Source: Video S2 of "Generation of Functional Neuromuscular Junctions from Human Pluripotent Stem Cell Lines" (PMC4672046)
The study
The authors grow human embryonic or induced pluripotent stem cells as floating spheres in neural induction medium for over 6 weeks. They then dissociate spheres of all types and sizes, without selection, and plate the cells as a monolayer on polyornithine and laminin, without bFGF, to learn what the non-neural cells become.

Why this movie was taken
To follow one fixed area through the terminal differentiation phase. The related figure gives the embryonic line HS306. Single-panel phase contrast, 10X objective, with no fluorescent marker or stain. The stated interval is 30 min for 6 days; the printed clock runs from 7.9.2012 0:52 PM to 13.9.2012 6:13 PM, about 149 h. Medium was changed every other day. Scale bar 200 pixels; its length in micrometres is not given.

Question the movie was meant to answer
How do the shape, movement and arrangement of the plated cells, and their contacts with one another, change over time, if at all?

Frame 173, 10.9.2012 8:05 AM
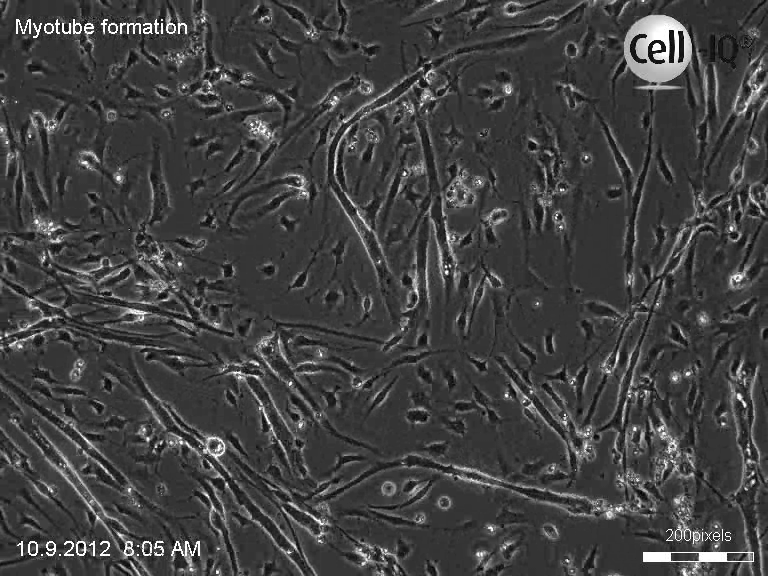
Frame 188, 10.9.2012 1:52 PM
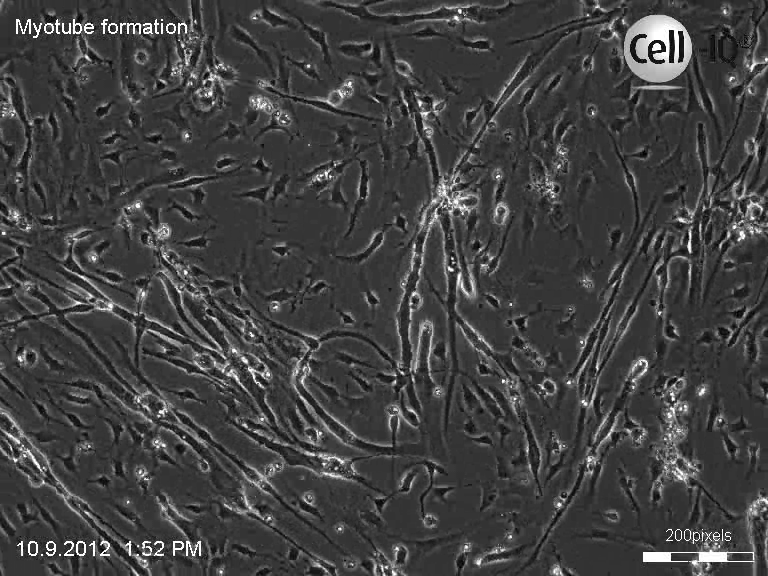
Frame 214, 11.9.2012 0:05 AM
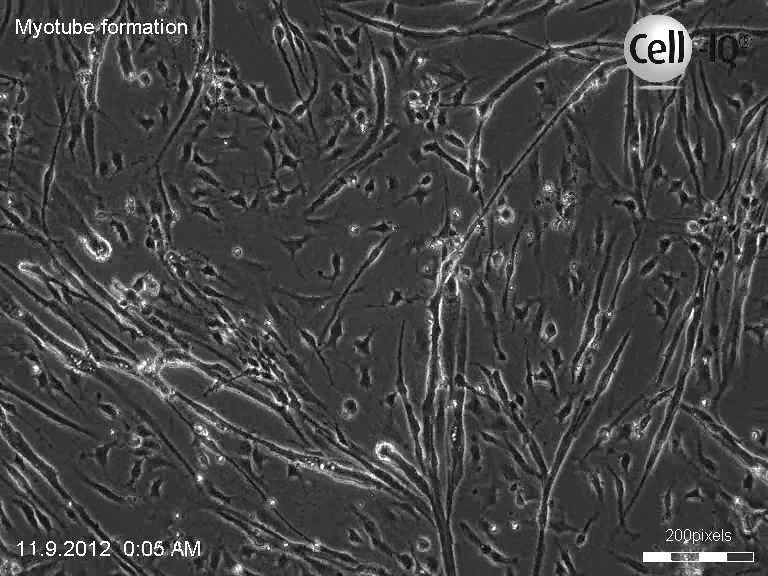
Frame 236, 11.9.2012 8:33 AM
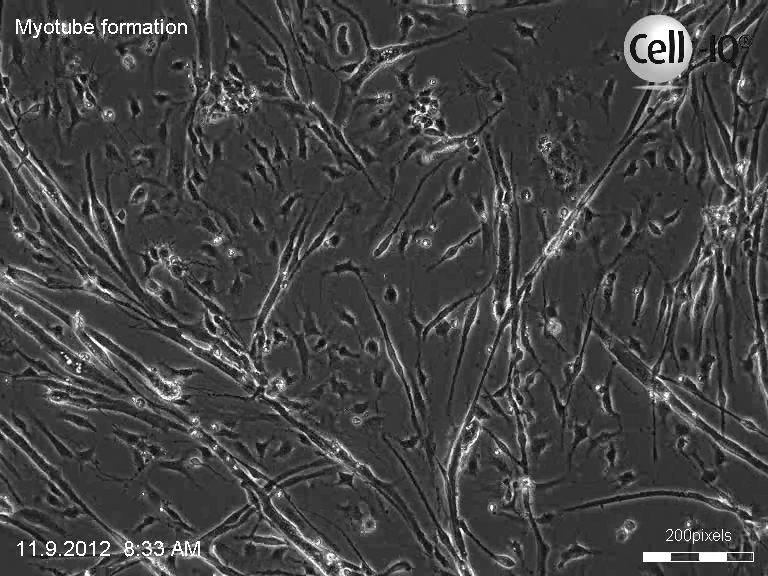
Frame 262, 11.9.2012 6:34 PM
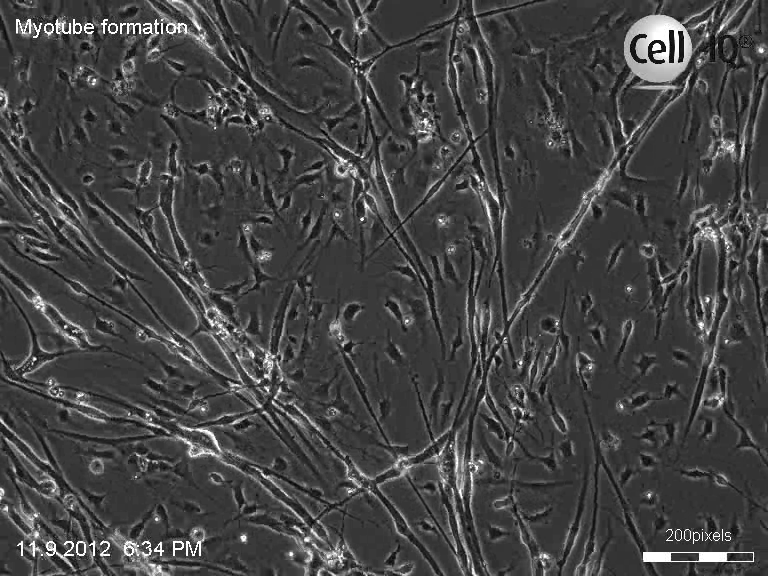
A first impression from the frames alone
The lasting order is a converging fan with a slowly changing focus, not a uniform parallel sheet. Seen: lower-left diagonal bundles and upright or oppositely leaning right-hand strands point toward a region near or below bottom centre from about frame 187, and a fan remains at the end although nearly every individual strand is replaced or slips. Established: elongated cell layers can behave as active nematics whose defects concentrate stress and cells. Inference: a focus may maintain the pattern while its parts turn over, so the organising unit could be the convergence rather than any cable.

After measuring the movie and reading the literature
A muscle-cell fan outlasts its moving strands
In one filmed patch of human muscle-forming cells, the strands settle into a fan-shaped pattern of directions that lasts about a day while the strands themselves slide or are replaced within hours, but the movie cannot show whether a focus below the picture holds the fan together or two differently pointing patches simply grew to meet.

What could not be tested comes first. The supposed focus lies outside the picture, there is one field, and no matrix, force or cell-type signal, so the cause of the pattern is open.

The pattern is real. Scattered cells become long strands arranged like a fan: global order rises from about 0.1 to 0.7. From frame 141 on, all 9 sampled frames fit a converging field better than random smooth fields do, and the fit holds in cross-validation. The fitted point stays below the field in 11 of 11 windows from frame 181; its drift is within error.

The fan outlasts the details. The late pixel pattern is almost forgotten in 6 h, while the aggregate measured the same way keeps its pattern over 12 h. Yet 136 of 164 blocks point within 20 degrees of their earlier direction 25 h later. Part of this is the shared mean direction: correlation is 0.70 with it and 0.46 without. Even where pixel memory is nil, local departures from the fan persist (correlation 0.37), less so before frame 309. Single strands were not tracked, so slipping and replacement are not separated.

How it arose favours patches over a centre, but not cleanly. The lower-left patch orders before the centre in 8 of 8 analysis settings; the upper-right patch does so lastingly in 6 of 8. The centre then takes intermediate directions. A constant splay, or two abutting domains, fits as well as a point.

My first flow test was blind: it missed inflow deliberately added to the frames. A corrected test finds weak late motion toward the fitted focus, up to 0.48 px per frame, mostly a uniform downward shift that could be stage drift. With that removed, only frames 314-350 hint at inflow (0.44+/-0.21), and before frame 261 the motion is outward. Directions fan more steeply toward the focus in frames 261-311, as an aster would, but not at the end. A focus is therefore neither shown nor excluded.

The source paper reports fusion and mobility; its Figure 1D shows the fan without comment, and its other figures and movie do not bear on it. C2C12 layers already show stationary patterns with cells moving along them, and differentiating primary myoblasts show order fixed by matrix. What remains new is the culture and the length of the record. A wider field with matrix staining would decide.

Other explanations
1) A focus just below the field organises the fan, as the first reader inferred: about 20%. For: a consistent off-screen fit; splay rising downward in frames 261-311 (7, 8, 11, 9 deg/100 px v synthetic aster 6.5, 7.5, 9.5, 10.5); strands joining near the bottom edge in frames 205-219; raw motion toward the fitted focus of 0.48+/-0.17, 0.45+/-0.10 and 0.17+/-0.07 px/frame in the last three windows. Against: that motion is mostly uniform downward shift, inseparable from stage drift; with translation fitted out it is 0.23+/-0.39, 0.44+/-0.21 and -0.02+/-0.15, and in the three windows before frame 261 it is outward (-0.59+/-0.15, -0.40+/-0.15, -0.52+/-0.10) although the fan already exists. Splay no longer rises downward in frames 351-384 (8.5, 7.5, 8, 7.5 v 5.5, 6, 7.5, 8).
2) Physical anchor (early aggregate, well edge, coating flaw): about 8%. For: first focus fits (675-700,750-900) share the aggregate's x. Against: by eye the aggregate is no longer there in frame 219, while the fan strengthens. An edge or flaw outside the field cannot be tested.
3) Long-lived strands simply persist: about 6%. Against: pixel memory is lost in 6-12 h. For: 0.18 coarse correlation at 12 h.
4) Image artefact: about 1%. Jumps measured, overlays masked.

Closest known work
PMC10019763 (opened), nearest for the moving-parts result: C2C12 layers keep +1/2 defects stationary, some for 15 h, while individual cells still move along the orientation lines, and cells converge at the defect head. Differs: non-fusing myoblasts; defect core in view.
PMC13594122 (opened in part), nearest for myotube formation: primary myoblasts gain nematic order as myotubes form, matrix coupling stabilises defects (12-16 h or more), and reseeded matrix reproduces them. Differs: primary myoblasts; defects, matrix and stress measured.
PMC10730704 (abstract only): self-organised bundles of aligned muscle fibres in a human neuromuscular culture; no orientation dynamics in the abstract.
Left as new: only the setting (human pluripotent mixed culture) and the length of the record (a day or more, one field).

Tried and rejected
WITHDRAWN: my first flow test subtracted each frame's median motion and seemed to show no inflow. A control with injected inflow of 1 and 3 px/frame recovered almost none of it, so that null is void, as is its figure of near-zero mean drift. The replacement recovers injected flow (0.37, 1.36, 3.33 for 0, 1, 3) and is reported instead; it keeps only matches above 0.5, 64-px windows and shifts up to 14 px.
Splay-by-height: partly met in frames 261-311, failed at the end; the frame 181-230 top-row slope hit the search limit and is unused. Texture contrast, a poor proxy for density, shows no consistent pile-up downward, though bands at y 288-480 are often highest. Splay exceeds bend in most late samples, fitting a fan, but the ratio fluctuates. Defect charge not computed: the supposed core is outside the field. Fusion and cell identity cannot be scored without labels.

